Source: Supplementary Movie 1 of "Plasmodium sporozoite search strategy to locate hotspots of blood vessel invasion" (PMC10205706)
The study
The authors inject Plasmodium berghei sporozoites, the malaria stage delivered by mosquitoes, into the ear dermis of living, anaesthetised mice. They film them by spinning-disk confocal microscopy, track them, and analyse statistically how they move in the tissue and around blood vessels.

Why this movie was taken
It is an example of individual sporozoite behaviour in a field that includes a blood vessel. It is a single panel. Sporozoites and vessel walls both appear in grey to white. In the study sporozoites express a fluorescent protein (mostly GFP), and vessels are seen with flk1-GFP endothelial cells or anti-CD31 antibody; which was used here is not stated. The authors follow two sporozoites by colour, one cyan and one red; the colours appear to be added for tracking and are not separate markers. Frames are probably projections of z-stacks covering about 30 µm. The printed clock runs from 00:00 to 10:37, read as min:s, over 138 frames (about 4.6 s apart). Scale bar 10 µm.

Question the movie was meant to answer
How do individual sporozoites move in the dermis, and does their motility differ with position relative to a blood vessel or between parasites?

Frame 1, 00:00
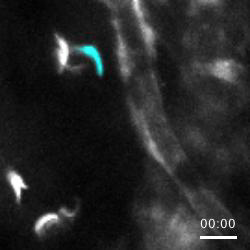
*Plasmodium berghei* sporozoites have been deposited in the ear dermis, where they must migrate through collagen-rich matrix and enter a blood vessel to reach the liver. Each is a polarised, crescent-shaped cell that glides without cilia or lamellipodia. In work on isolated sporozoites, an actin-myosin motor beneath the plasma membrane drives TRAP-family adhesins rearward, pushing the cell forward at about 1-3 µm/s (PMC4594146), and the cell's built-in curvature bends its path into circles. In tissue, matrix and vessel walls can redirect that path. The experiment asks whether proximity to a vessel changes how a parasite moves, and whether individuals differ.

Here, a capillary-sized vessel, roughly 8-10 µm across, crosses the dermis, its two endothelial walls outlining a darker lumen. At least five sporozoites lie outside it, all on one side, counting a dim curl beside the bright arc farthest from the tracked cell. The tracked parasite, bent into an arc, is closest, about 5 µm from the wall, so it has neither contacted nor entered the vessel in this projection, which hides depth. Faint tails beside some parasites may be shed surface material or blur from movement during the z-stack. One frame cannot establish speed, direction or which end leads.

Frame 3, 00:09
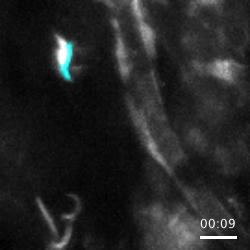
The tracked sporozoite is gliding, and its curved path has carried it away from the vessel. Its trailing end still lay along its old arc after the first interval while the front reached the neighbouring parasite; the front then turned and ran alongside it. The front advanced about 7 µm, then about 3 µm (roughly 1.5, then 0.7 µm/s), leaving the cell about 13 µm from the wall. The slowing may reflect the turn, the neighbour or movement in depth. Being near the vessel has not held this parasite so far, but it has not touched the wall either.

Individuals differ: that neighbour stays put, while a folded parasite farther away extended and probably became the straight, dimmer rod about 10 µm on. Straightening suggests a flexible body squeezing through matrix, and dimming suggests a change of depth. Another sporozoite curves around in a counterclockwise turn, and the dim one beside it reorients within a loop about 7 µm wide.

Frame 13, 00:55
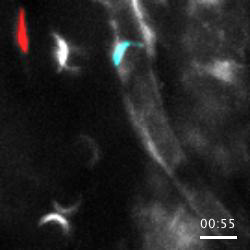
The tracked sporozoite has left its stationary neighbour and engaged the vessel, travelling counterclockwise in a loop about as wide as the vessel. It reached the near wall by 00:18 after a fast run, over 3 µm/s in its last step, and spanned the vessel to the far wall by 00:23-00:27. Contact did not slow it at once: after crossing at 0.6-1 µm/s it ran along the far wall at about 2 µm/s until 00:37. It then turned sharply in place, nearly stopping for about 10 s, and recrossed to the near wall by 00:55 at about 1 µm/s. Its body extended beyond both walls and was not swept off by blood, so it is probably gliding over the outside, perhaps wrapping around it, rather than inside the lumen. The projection cannot show whether it passed above and returned below. The curved surface may suit the cell's own curvature; in other dermal imaging, sporozoites often circle vessels before entering or leaving (PMC4594146). Hidden movement in depth may account for part of the slowing.

Away from the vessel, two sporozoites keep turning in small arcs, so circling does not require a vessel. A second tracked parasite has appeared about 24 µm from the near wall, entering from the side or from depth.

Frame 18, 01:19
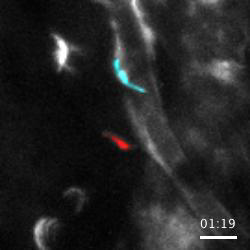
The two tracked sporozoites now behave in opposite ways. The one on the vessel slows: its front advances about 6 µm along the near wall, nearly stalls for about 10 s, then sends a thin tip obliquely toward the far wall by 01:19, bending counterclockwise as before. Its waisted body may reflect squeezing between vessel and matrix, or an attempt to enter. Nothing shows entry.

The second creeps at first (about 0.5 µm/s), then from 01:05 accelerates to roughly 2-3 µm/s and passes the stationary parasite. At 01:19 its front is still about 4-5 µm short of the near wall, and it has not paused, having covered over 2 µm/s in the last interval. Each time, its rear reaches where its front had just been, as expected of a cell gliding along its own track. Its curving path need not mean attraction to the vessel: another sporozoite runs about as fast in the opposite direction and disappears from view.

The two circling parasites remain in place; the brighter alternates sides roughly every 5 s, consistent with a 9-10 s lap at over 2 µm/s. Circling therefore confines a fast cell, unlike the stationary neighbour.

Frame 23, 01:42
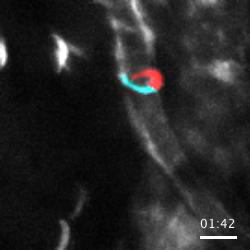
Both tracked sporozoites now occupy the same stretch of vessel, and both slow there. The second dashes across the vessel, its front covering about 15 µm by 01:23 (over 3 µm/s). It then drops below 1 µm/s, follows the far wall, and from 01:33 hooks counterclockwise back toward the near wall. Neither is carried off by blood, so this still fits gliding over the vessel surface better than entry. Hidden movement in depth could exaggerate the slowing.

The first parasite creeps at about 0.2 µm/s. Its waist stays nearly fixed just inside the near wall while the thick part shifts from behind it to ahead of it, which supports squeezing through a tight gap. The projection cannot tell whether that gap lies beside the vessel or through its wall.

The two cells end as a near-closed ring as wide as the vessel. They may obstruct each other, but the second had slowed by 01:28, as it reached the first's tip, so vessel and neighbour effects cannot be separated. Away from the vessel, the bright circler keeps its rhythm.

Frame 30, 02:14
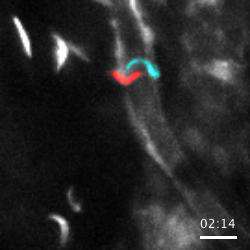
The two vessel-associated sporozoites circulate slowly along the same loop, the second ahead of the first. Both nearly stall until 01:46, then the first takes over the far-wall bend as the second's rear clears it. Where they overlap, identity rests on the authors' tracking. The second creeps back across, then by 02:05 pokes beyond the near wall and kinks against its earlier counterclockwise turn, probably deflected by wall or matrix. The first follows with a thin front (about 0.7 µm/s) and regains the near wall by 02:10, roughly 50 s after its front left it, against 9-10 s per lap for the bright circler away from the vessel. Neither is swept away, so circling the outside remains likelier than entry.

The loop continues as the pair separate, so mutual blocking is unlikely to explain all the slowing. Yet another sporozoite leaves straight across the far wall by 01:51 at about 2 µm/s. It may have passed at another depth, so crossing the vessel in projection does not by itself mean slowing or capture.

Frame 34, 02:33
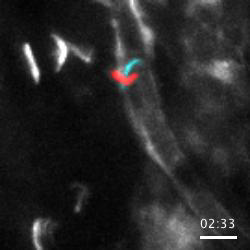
The two vessel-associated sporozoites now move differently at the same site. The second is essentially arrested, still kinked across the near wall, its rear shifting by about 1 µm at most. The first keeps circling counterclockwise: its rear leaves the far wall and follows its own arc at about 0.3 µm/s, and by 02:33 a tip in its tracking overlay shows just beyond the second's kink. It is therefore probably slipping over or under its stalled partner, so the kink is not a complete barrier. Neither is swept away, so entry remains unsupported.

Slowness is not exclusive to the vessel. Far from it, a straight sporozoite pushes a thin front ahead at 0.6-0.7 µm/s, its bulk follows, and it nearly stops by 02:33, which suggests squeezing through tight matrix.

The bright circler partly leaves the field at 02:24 and repeats its position after about 14 s, longer than the 9-10 s lap estimated earlier, though sampling is coarse. It still laps faster than the first parasite's roughly 50 s.

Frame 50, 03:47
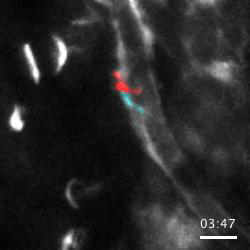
Both vessel-associated sporozoites stall together, ending the first one's slow circling. The first slips past its partner and advances along the near wall at about 0.4 µm/s until 02:56, when its thin front bends obliquely across the vessel. It then barely moves for about 50 s, lying roughly 7 µm farther along the vessel than its earlier path.

The second unkinks between 02:56 and 03:10 as its lumen-side arm withdraws. By 03:24 a thin process reaches back across the vessel, lower than before. A lobe outside the wall hardly shifts, but the two cells overlap there, so it could belong to either and which end of the second leads is uncertain. Both cells now have thick bodies at the near wall and thin ends projecting inward, probably because both are squeezed by the same barrier. Attempted entry is possible, but neither is carried off.

Away from the vessel, motility persists. A thin sporozoite that had lain against the crescent swings free at 02:42, curls beside it and leaves by about 03:29, while the crescent and the rod stay fixed. Arrest therefore does not require vessel contact, and it affects one of two cells sharing the same spot. The two circlers keep turning and others pass through.

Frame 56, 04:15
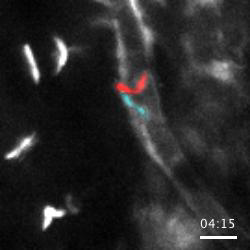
The vessel-associated pair's shared stall loosens, mainly because the second sporozoite resumes its counterclockwise path. From about 04:01 its thin lumen-side end hooks along the far wall, advancing roughly 4-5 µm overall, under 0.3 µm/s. That end thickens as the bulk at the near wall thins, consistent with the cell drawing its body through a constriction. This identifies the lumen-side end as the front. It stays beside the far wall and is not swept off, so slow movement around the vessel still fits better than entry.

The first barely advances, perhaps 1 µm, and its tip hardly turns. The lobe outside the near wall may be its rear, because the tracking overlay assigns it to the first at 03:57-04:01, before it disappears by 04:06.

Away from the vessel, the bright circler slips out at the field edge by 04:01, so its loop was not a permanent trap. A fast sporozoite then sweeps past the dim circler, and is probably the kinked cell that occupies the bright circler's corner by 04:11, although the circler could have returned. The outlying rod and crescent remain arrested.

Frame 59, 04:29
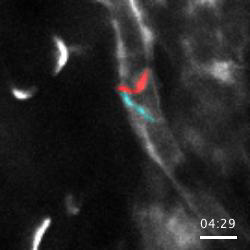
An arrested sporozoite outside the vessel restarts, showing that its stall of about 100 s was reversible. The rod beside the still-fixed crescent creeps forward at about 0.4 µm/s, accelerates to over 1 µm/s, then bends clockwise into an arc by 04:29, its dim trailing end near where its leading end had been. It was therefore viable, perhaps held by strong adhesion or tight matrix until the front found a path.

On the vessel, the first sporozoite resumes slow progress. Its tip advances roughly 2-3 µm (about 0.2 µm/s) to just short of the far wall, while its rear stays at the near wall. This apparent lengthening probably reflects straightening or less tilt in depth. The second's tip gains only about 1 µm, but more of its bulk lies inside the wall outline, supporting passage through a constriction. Entry remains unproven.

Near the field edge, the cell that had kinked straightens and pauses for several seconds, then creeps outward; the dim circler keeps turning. Fast and slow phases thus alternate even away from the vessel.

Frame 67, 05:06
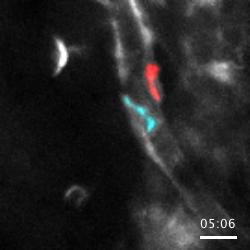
The second sporozoite has pulled free of the near wall and regrouped at the far wall, still without being carried off. Its thin rear leaves the near wall between 04:34 and 04:43, then draws up behind the front until the cell is a compact, roughly 5 µm mass by 04:52, probably because it tilted steeply in depth. By 05:02 a thin end extends about 5 µm along the far wall (about 0.5 µm/s), then nearly pauses. This end runs against its earlier counterclockwise direction, which would fit a cell rounding the vessel's side, though a deflection within the lumen is not excluded.

The first sporozoite's tip also turns back at the far wall, hooking clockwise by a few micrometres and thickening as its rear inches off the near wall. Both bends suggest the vessel boundary steers them.

Off the vessel, the restarted rod glides at roughly 1 µm/s or more, turning clockwise through about a full loop before leaving the field by 04:48. The straightened sporozoite near the field edge also exits, and the dim circler keeps turning. The crescent remains arrested.

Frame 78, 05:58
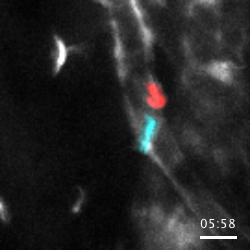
The first sporozoite breaks its long stall and recrosses the vessel. Until about 05:34 its front gains only about 1 µm while its rear stays at the near wall. The rear then withdraws, and between 05:48 and 05:58 it slides about 5-6 µm (about 0.6 µm/s) as the front runs obliquely to the near wall at about 0.4 µm/s. The kinked cell becomes a straight, thick rod, as if its body passed through a fixed bend and release of the rear freed it. The front appears to project slightly beyond the wall, fitting a slow zigzag or helical route around the vessel's outside better than entry.

The second draws its bulk forward along the far wall (rear about 0.1 µm/s), and its front hooks clockwise from about 05:34. Both now turn against their earlier counterclockwise sense, perhaps because they are gliding on the vessel's opposite face, though wall deflection is also possible.

Away from the vessel, the dim circler keeps turning and the crescent stays arrested. A sporozoite creeps in at the field edge from about 05:39; whether it is one seen before cannot be told.

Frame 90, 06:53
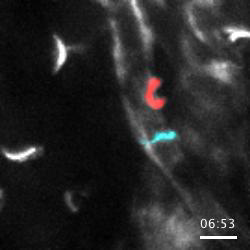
The first sporozoite strengthens the case for slow movement around the vessel. By 06:07 its body arcs from near wall to far wall. Either the front turned back there at about 1 µm/s, or the free end swung about an adherent one. It then nearly stalls until 06:25, before its near-wall end withdraws at about 0.5 µm/s. At the far wall it shortens to about 5 µm, as if tilting in depth, and by 06:53 a thin process reaches back beyond the near wall. Rounding the vessel's side and returning across the opposite face would explain this sequence, though squeezing through the wall is not excluded.

The second turns almost in place, opening from a compact mass into a C-shape by 06:35, then barely moving. If the upper end now leads, it continues its clockwise turn.

Across the far wall, two other parasites contrast. A curved, sporozoite-sized cell noses in at 06:12, gains a few micrometres and stops by about 06:16, roughly 12 µm from the vessel. From 06:25 what is probably one sporozoite runs roughly parallel to the vessel at about 2 µm/s. Arrest and fast gliding therefore coexist in the same strip of matrix. The dim circler keeps turning and the crescent stays arrested.

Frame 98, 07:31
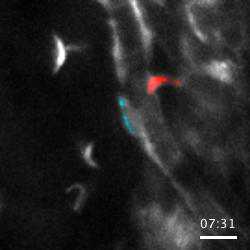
Both vessel-associated sporozoites break their slow phase, leaving the vessel's outline on opposite sides. The first draws its rear off the far wall at about 0.3 µm/s, its body kinked where it crosses the near wall. After 07:12 it releases, turns and glides along that wall's outer edge at roughly 0.5-0.8 µm/s. Emerging on the outside without being swept away strengthens the case for passage around the vessel, although brief entry cannot be excluded.

The second stays almost fixed until 07:12. Its upper end then leads, confirming the clockwise turn, and by 07:31 a thin front reaches about 7 µm beyond the far wall, at up to 0.8 µm/s, while the bulk lags. It is probably squeezing into adjacent matrix, so vessel contact slowed it without holding it permanently.

Away from the vessel, what is probably one sporozoite grazes the field edge, curls tightly there for several seconds, then crosses back at about 1.5-2.5 µm/s, turning clockwise and pausing about 15 µm from the near wall by 07:26. Abrupt stopping therefore needs no vessel contact. The dim circler keeps turning, while the crescent and the curved parasite beyond the far wall stay arrested.

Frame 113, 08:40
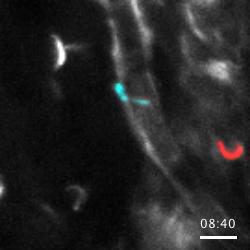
The two tracked sporozoites part ways: the second disengages from the vessel and speeds up, while the first returns to it, so the first's departure at 07:31 was only an excursion along the outer wall. By 07:45 its thin front has recrossed to the far wall at about 0.7 µm/s. Its bulk gathers there by 07:58, returns to the near wall by 08:17, and then sends a thin front inward again, slowing to about 0.2 µm/s by 08:40. This roughly 50 s cycle resembles its earlier lap, favouring circling around the vessel. Its repeated waist at the near wall suggests a persistent tight gap; entry remains unproven.

The second pulls its whole body off the vessel by 07:40 and glides clockwise through two adjoining loops, the first back beside the far wall, the next farther out. It moves at about 1.4-1.8 µm/s in bursts, slowing to about 0.4 µm/s beside the wall, against about 0.1 µm/s on the vessel. By 08:31 it has jumped another 13 µm or so (nearly 3 µm/s), then turns almost in place about 13 µm from the wall. Fast motility thus returns once it is off the vessel, but matrix can also confine it.

On the vessel's other side, the paused parasite keeps turning on the spot, then fades by 08:31. The dim circler keeps turning and the crescent stays arrested.

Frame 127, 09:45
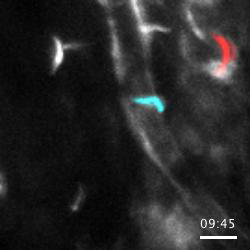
The two sporozoites now move in sharply different ways: the second runs fast through matrix while the first is still inching through its tight gap at the vessel. The second turns almost in place, mostly counterclockwise, until about 09:22. It then breaks out and glides in a wide arc of the same sense, accelerating from about 0.6 to at least 1.5 µm/s, and ends roughly 20 µm from the far wall. Its motor was therefore intact, so its earlier slowness on the vessel was local and reversible.

The first's tip gains only about 1 µm by 09:22, while its bulk passes from behind the waist at the near wall to ahead of it. Its rear then clears the waist, and its front hooks clockwise at the far wall by 09:45. This crossing exceeds 65 s, so the 50 s cycle is not regular. Entry remains unproven.

Another sporozoite appears across the far wall by 09:45, with a thin process outside. One beside the arrested crescent lingers from 08:50 to 09:13, then disappears from that site; the dim circler keeps reorienting.

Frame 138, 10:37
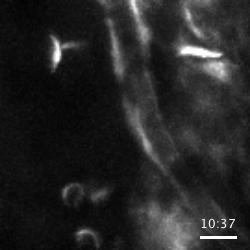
The first tracked sporozoite vanishes at the vessel, while the second glides away. The first swings clockwise from the far wall, its front creeping at about 0.1 µm/s until 10:13. It then accelerates, its lower end reaching the near wall by 10:23, and by 10:27 it lies along that wall within the vessel's outline, its tail still pointing to the far wall. At 10:32 no trace of it remains, although one interval earlier (about 5 s) it was as large and bright as before. It showed no such loss in the previous ten minutes. Disappearance at a vessel is one sign used to score blood entry in other dermal imaging (PMC4594146), and the authors' legend calls this parasite the invader, so passage through the wall and removal by blood is the likeliest reading. The crossing itself falls between frames.

The second keeps curving counterclockwise through matrix at roughly 0.6-0.7 µm/s and leaves the field by 10:13. The legend says this non-invader eventually enters a lymph vessel. No lymphatic marker shows that here, and it is still gliding along its own axis rather than drifting sideways, the sign of lymphatic entry used elsewhere (PMC4594146).

Another sporozoite enters beyond the far wall from 10:27. The dim circler keeps turning and the crescent stays arrested: motility differs among individuals, and slowing near this vessel was common but neither universal nor permanent.

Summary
*Plasmodium* sporozoites glide through the dermis as flexible, curved cells, probably driven by the actin-myosin motor described in isolated parasites; matrix and vessel walls appear to redirect them. The first tracked sporozoite starts about 5 µm from a capillary-sized vessel, moves away, then reaches it by 00:18 at over 3 µm/s. The second crosses the vessel by 01:23, equally fast. Both then slow, mostly to 0.1-0.4 µm/s, circling, kinking and stalling within roughly the vessel's width. For minutes neither is swept away, which favours movement around the outside. The second leaves from 07:31, loops through matrix at up to 1.8 µm/s, pauses, then reaches about 2 µm/s and glides out of the field by 10:13. The first makes a brief excursion, returns, and disappears from the vessel between 10:27 and 10:32, probably into the blood. Away from the vessel, a dim sporozoite keeps circling, a rod restarts by 04:20 and a crescent never moves.

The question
The movie answers largely, as an example. Sporozoites move by gliding in arcs, loops and straight runs, with pauses, and individuals differ. Slowing at the vessel is clear for both tracked cells. The second averages 2.7 µm/s on approach (01:05-01:23), about 0.1 µm/s at the vessel (02:00-07:26) and about 1 µm/s after leaving (07:31-08:31). The first still runs at 2 µm/s about 20 s after contact (00:32-00:37), so slowing is not instant. The authors' legend describes the same switch from high to low motility in an invader (the first) and a non-invader (the second), so slowing does not predict entry. Other work also finds slower, more confined movement near vessels, on average 1.06 against 1.38 µm/s (PMC4594146). Position is not the only influence, because another parasite crosses the vessel's outline at about 2 µm/s by 01:51, and others stop or circle far from it. Two cells at one site and hidden depth prevent a general rule. The first's loss within one 5 s interval fits entry, but the crossing is not seen; the lymphatic fate given for the second is not visible here.

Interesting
1. The first sporozoite's waist stays near the wall while its bulk passes through (01:19-01:42, 08:40-09:45). The cell probably squeezes through a tight gap; I am moderately confident of constriction, but not whether the gap lies beside the vessel or through its wall. Fast 3D imaging with labelled basement membrane and a lumen dye would distinguish these.

2. Both tracked sporozoites turn counterclockwise early, then clockwise (from about 05:06). Gliding with fixed handedness on the vessel's opposite face would explain this, but the second also loops clockwise in matrix (07:31-08:17) and later counterclockwise (09:22-10:09), so tissue can reverse the projected turn without a vessel; confidence is low. Depth-resolved tracking around vessels and inert pillars of similar diameter could test it.

3. A rod stationary for about 100 s (02:33-04:15) restarts, while the neighbouring crescent never moves and another parasite stops beyond the far wall from about 06:16 to the end. Arrest can therefore be reversible, which I hold firmly for the rod; the others could be dead, adherent or trapped. Viability and calcium reporters, matrix imaging and longer filming could separate these.

